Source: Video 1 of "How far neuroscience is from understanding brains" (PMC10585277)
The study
A theory article on obstacles to understanding brains. It uses earlier recordings from isoflurane-anaesthetised ferrets shown visual stimuli as examples of how activity can be followed in both space and time across the cortex.

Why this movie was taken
It is a single-trial example covering the time before and after a visual stimulus. By the caption, it shows the temporal derivative of the voltage signal (excitation and inhibition) over visual areas 17, 18, 19 and 21. A stationary 3° × 3° square appears at 0 ms and is exposed for 133 ms. The printed clock runs from -187.7 to 313, taken to be ms; the caption describes only -180 to 200 ms. The colour bar runs from 0 (black) through blue, green, yellow and red to 0.0001 (white), with no unit and no negative values, so how inhibition is displayed is unclear. Two pink lines cross the field; they may be area borders, but this is not stated for this movie. There is no spatial scale bar. The match rests on file name and caption; a related movie (Video 5, spatial derivatives, 250 ms exposure) cannot be excluded.

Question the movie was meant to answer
How does the voltage signal vary over these visual areas before and after the stimulus, in space and time?

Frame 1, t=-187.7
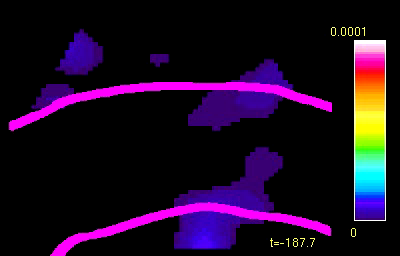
The ferret's visual cortex is idling before any stimulus, with small groups of neurons drifting in membrane potential on their own. Areas 17, 18, 19 and 21 lie side by side and each holds a map of visual space. Retinal input arrives through the thalamus, and horizontal axons, together with feedforward and feedback axons between areas, spread excitation that local inhibitory neurons limit. In voltage-dye recordings generally, the signal is a population average dominated by dendrites in the upper layers, so it mostly reports synaptic input rather than individual spikes. By the caption, this map shows its rate of change: a patch probably marks net depolarisation under way, though how falling voltage is displayed is unclear.

At 0 ms a small stationary square will test where this tissue responds first and how activity spreads between areas. Now, nearly 190 ms earlier, most cortex shows no displayed change, and the few separate patches sit near the bottom of the scale. Two larger ones straddle the drawn lines; if those are area borders, ongoing activity is not confined to one area. Spontaneous synaptic input under isoflurane probably explains the patches, but in a single trial, residual noise or heartbeat-related signal could contribute.

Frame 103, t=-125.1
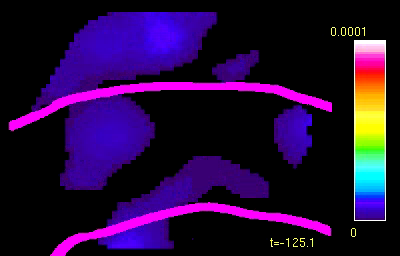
The cortex's ongoing activity waxes and wanes across the imaged areas, with no stimulus yet to drive it. The earlier patches shift and then vanish, leaving no displayed change by about -156 ms. Rising voltage then returns mainly as one patch, which grows inward from the edge beyond the upper line after -151 ms and crosses that line by -140 ms. It breaks up by -134 ms, and by -125 ms broader patches lie on both sides of each drawn line, covering about 40% of the tissue. Most remain near the bottom of the scale.

The lull need not mean silent neurons: membrane potential could be steady, or falling if negative rates are drawn as zero. Local inhibition and the decay of synaptic currents would both end a brief rise.

The first patch, growing inward from the edge, suggests activity entering from outside the field or spreading along horizontal axons. The later, scattered patches hint instead at shared thalamic or cortico-cortical input. A heartbeat signal or noise could likewise rise widely at once. Either way, the square will arrive on a changing background, so a response must exceed these fluctuations.

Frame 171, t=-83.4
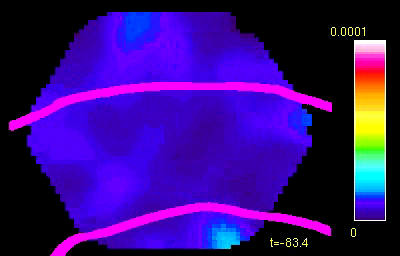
The visual cortex moves from patchy, local fluctuation into a slow rise in voltage shared by nearly all the imaged tissue. With the stimulus still 83 ms away, the square cannot have caused it. The rise builds unevenly: patches shrink to about 15% of the tissue at -117 ms, cover more than 60% by -109 ms, then open gaps and refill until almost the whole field is depolarising by -83 ms, on both sides of each line.

No single front sweeps across, which favours shared input over spread from one edge. Thalamic and cortico-cortical drive could be depolarising many neurons together, as in the slow, widespread fluctuations known from anaesthetised cortex. The rate stays low nearly everywhere, so this is probably weak, mostly subthreshold input. A heartbeat-related signal could also rise this broadly.

The fastest changes, about a quarter of the scale, jump between points on the field's rim: beyond the upper line at -117 and -107 ms, and beyond the lower line at -109 and -85 ms. Input entering from outside could do this, but noisier edge detectors are simpler, because tissue inside the field stays below about 15%.

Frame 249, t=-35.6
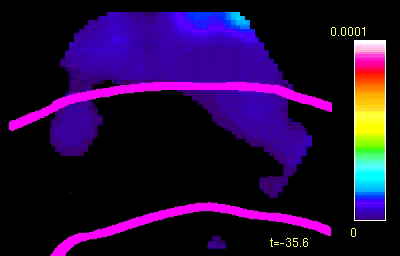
The shared rise in voltage is ending, and the visual cortex is returning to patchy change before the square appears. Nearly all the imaged tissue keeps depolarising slowly until about -60 ms, then large gaps open by -51 ms. Tissue between the lines partly recovers by -43 ms, but most of it shows no displayed rise by -36 ms. Depolarisation continues mainly beyond the upper line, crossing it at both flanks, so the line does not fence off the activity.

Because this is a rate, the gaps do not mean the voltage is back at its starting level. After tens of milliseconds of rising, those neurons may be near a plateau or already repolarising as shared input fades, inhibition catches up and charge leaks away. A waning heartbeat signal remains possible.

The fastest spots still move around the field's rim, reaching about a fifth of the scale while the interior stays slower, which again favours edge noise over a local hotspot.

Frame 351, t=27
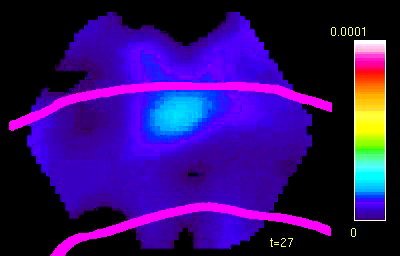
The cortex has probably begun its response to the square: a compact population just below the upper line is now depolarising fast, at about a quarter of the scale. Until then, low-rate fluctuations kept waxing and waning through stimulus onset. That site shows no displayed rise at 16 ms, so its acceleration begins between 16 and 27 ms, a delay consistent with retinal and thalamic processing.

A small square should drive thalamic axons converging on one spot of the visual map, and their synapses, amplified by local recurrent excitation, would produce such a focus. A weaker flank reaches across the line, perhaps through horizontal axons or input to the neighbouring map.

The rim reached a similar rate at 16 ms, so speed alone does not identify a response; the interior position and timing make the case. Nearly all other tissue is also rising slowly, but it did so before the stimulus, so that part may be ongoing activity. No secondary focus stands out near the lower line.

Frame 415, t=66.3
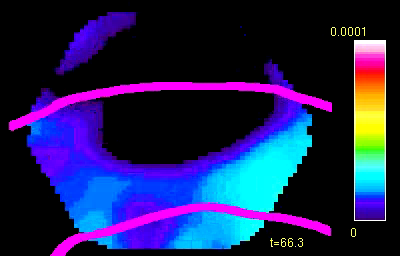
The visual cortex has gone through the fast depolarising phase of its response, which confirms the earlier focus as its onset. By 33 ms that population accelerates and a second peak forms across the upper line; by 41 ms they merge at about 90% of the scale. The line is probably the 17/18 border: in similar recordings the drawn borders mark the vertical meridian, and a central square maps to 17/18 (PMC2441438). Shared thalamic drive could then excite both maps.

From 37 ms tissue beyond the lower line speeds up while a patch between the lines lags, favouring inter-area axons over horizontal spread alone. The focus slackens near 45 ms, then reaches the top of the scale on the upper line at 50 to 52 ms, perhaps through feedback or recurrent excitation.

The fastest rise then leaves the centre: it shifts along the upper line to one flank by 55 ms, at about 95%, and to the opposite flank nearer the lower line by 59 to 60 ms, at about 75%. The centre stops at 62 ms, and by 66 ms only tissue toward the lower line is appreciably depolarising. The square is still on, so inhibition and synaptic depression probably halt the rise. Central voltage may be peaking or already falling, not necessarily back at baseline.

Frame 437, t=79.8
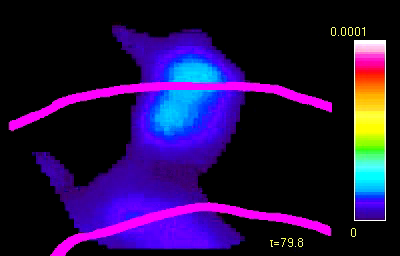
The visual cortex finishes its first depolarising volley, pauses, then starts a second rise at the original response site. The tissue around the lower line is last to stop: only remnants still depolarise there at 70 ms, and no rise is displayed anywhere from 71 to 75 ms. The stop thus reaches this region after the centre, consistent with its later excitation. Steady voltage would probably leave scattered noise patches, as before the stimulus, so the blank field suggests that voltage is falling almost everywhere, with inhibition briefly outweighing excitation.

At 76 ms a faint rise appears along the lower line, and by 77 ms near the upper line too. By 80 ms two linked populations straddling the upper line rise at about a fifth of the scale, while tissue around the lower line rises more slowly. This return to the responding site favours stimulus-related input over ongoing fluctuation. The square is still on, so sustained thalamic drive, recurrent excitation or waning inhibition could restart it. Feedback from higher areas is also plausible, but the lower line leads by only about 1 ms and stays slow, so a sweep from there is not shown.

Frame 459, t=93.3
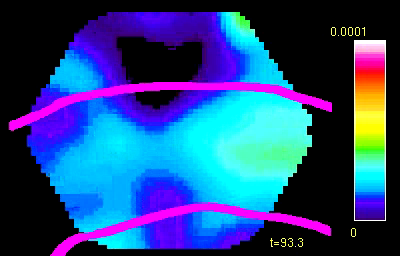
The visual cortex turns its second rise from a local event into one that spreads far beyond the square's original response site. The two linked populations merge into a single focus just below the upper line, depolarising at about a third of the scale by 86 ms. Excitation then expands along the strip between the lines, and the fastest rise moves to one flank by 91 ms. The opposite flank joins later and faster tissue there appears only by 93 ms. By then the part of the original site beyond the upper line has stopped rising, while the part below the line is still rising but slowing.

The square is stationary, so this outward shift is not stimulus motion. Long horizontal axons probably carry subthreshold excitation to neurons mapping surrounding visual space, while inhibition and synaptic depression restrain the centre. The stop there could mean plateau or falling voltage. Broad feedback could add to the spread, but tissue around the middle of the lower line slows before the flanks accelerate, which argues against a simple sweep from there. Rim noise may exaggerate the edge peaks.

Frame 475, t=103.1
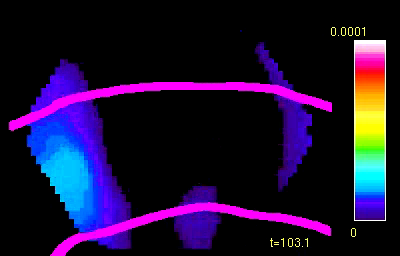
The visual cortex is ending its second rise in roughly the order it began: the original response site first, the surrounding flanks last. From 93 to 99 ms, the tissue with no displayed rise grows from that site across the upper line and into the strip between the lines, separating two flank populations. The earlier flank is already slowing, while the opposite one peaks at about a third of the scale near 97 to 99 ms. Most tissue then stops within a few milliseconds, and by 103 ms only the later flank still depolarises appreciably. Its peak lies inside the field at 97 ms, so rim noise alone is unlikely to explain it.

The square is still on, so its removal cannot be the cause. Inhibition probably catches up with excitation outward from the centre, with synaptic depression helping, while horizontal axons excite the flanks later. The abrupt final stop suggests a more widely shared inhibition or loss of input. The stopped neurons may be at a plateau or repolarising.

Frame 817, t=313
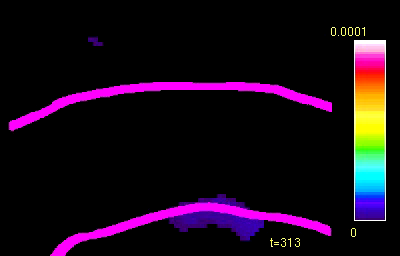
The visual cortex is now nearly free of displayed depolarisation, but only after four more rises since 103 ms. With the square still on, tissue at the original site and a flank beyond the upper line rises from 115 ms. The rise fills the field by 126 ms at up to about 45% of the scale, then stops beyond the upper line first and ends by 142 ms. A focus between the lines starts at 160 ms, shifts to the original site by 167 ms and ends by 176 ms.

From 177 ms, some 44 ms after the square should have gone off, the original site rises again, peaking along the upper line at over half the scale near 187 ms and ending by 200 ms. Its place and delay make it a probable off-response: in similar ferrets, off-firing to a 133 ms square peaked at 178 ms and voltage at 219 ms (PMC2441438). A weaker rise from 229 to 254 ms begins at the same site and moves to one flank and across the lower line.

These intervals of 20 to 50 ms are too short and irregular for a heartbeat. Alternating recurrent excitation and inhibition, or feedback, could cause the repeats. The 160 ms rise is hardest to place, because in those recordings net inward current dips 28 to 33 ms after offset. Now synaptic drive has faded, and the faint patch across the lower line could be ongoing input or noise.

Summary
The ferret's visual areas combine thalamic input with horizontal and inter-area axons, while inhibition and synaptic depression limit the excitation. This map shows where their pooled membrane voltage is rising. Before the stimulus, weak depolarisation waxed and waned, covering nearly all imaged tissue by -83 ms, breaking up by -36 ms and returning to almost 90% at -16 ms. Inside the field it never exceeded about 15% of the scale.

After the square appeared, a focus just below the upper line accelerated from about 23 ms, merged with a second peak across the line by 41 ms and reached the top of the scale at 50 to 52 ms. The fastest rise then moved to both flanks, the centre stopped at 62 ms, and no rise was displayed from 71 to 75 ms. A second rise returned to the original site by 80 ms, spread to the flanks and ended by 105 ms. A third followed at 115 to 141 ms. After the square should have gone off at 133 ms, rises came at 160 to 175 ms, 177 to 200 ms and 229 to 254 ms. Only faint patches remained by 313 ms.

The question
The movie answers the question partly. Before 0 ms, the voltage rises slowly and irregularly, sometimes almost everywhere at once. After the square appears, it rises in separate pulses that mostly start at or near the original site, spread to the flanks and toward the lower line, and stop near the centre first. The pulse peaking near 187 ms, centred on the upper line, is a probable off-response: its place matches the first response, and its delay is close to that reported for 133 ms squares (PMC2441438).

Falling voltage cannot be read from this scale, so inhibition and repolarisation are inferred, though the blank fields between pulses suggest voltage falling almost everywhere. The upper line is probably the 17/18 border and the lower perhaps 19/21, because such drawings mark the vertical meridian in similar work, but neither is labelled here. A single trial cannot fully separate response from ongoing activity.

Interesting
First, depolarisation stops and restarts twice while the square stays on, then again after it. The irregular intervals of 20 to 50 ms argue against heartbeat. Inhibition alternating with sustained thalamic drive, recurrent excitation or feedback could cause this. I am confident in the pulses, but not their cause. The 160 ms pulse is especially unexpected, because net inward current dipped 28 to 33 ms after offset in that work. Repeated trials with different exposures, combined with cooling higher areas, would test it.

Second, most pulses end at the original site before the surroundings, leaving an expanding zone without displayed rise. Inhibition could spread outward, as net inhibition does from the mapped site in averaged ferret recordings (PMC5360108), or each site could plateau after its own delayed excitation. I am confident in the order, but not the mechanism. Signed voltage maps, intracellular conductance recordings and local GABA blockade could separate these.

Third, the same flank between the lines is among the fastest tissue late in several pulses (66, 93, 134, 195 and 246 ms). Connections or map position could favour it, but dye staining or edge noise could too. My confidence is low to moderate. Moving the square, calibrating staining and tracing axons would help.

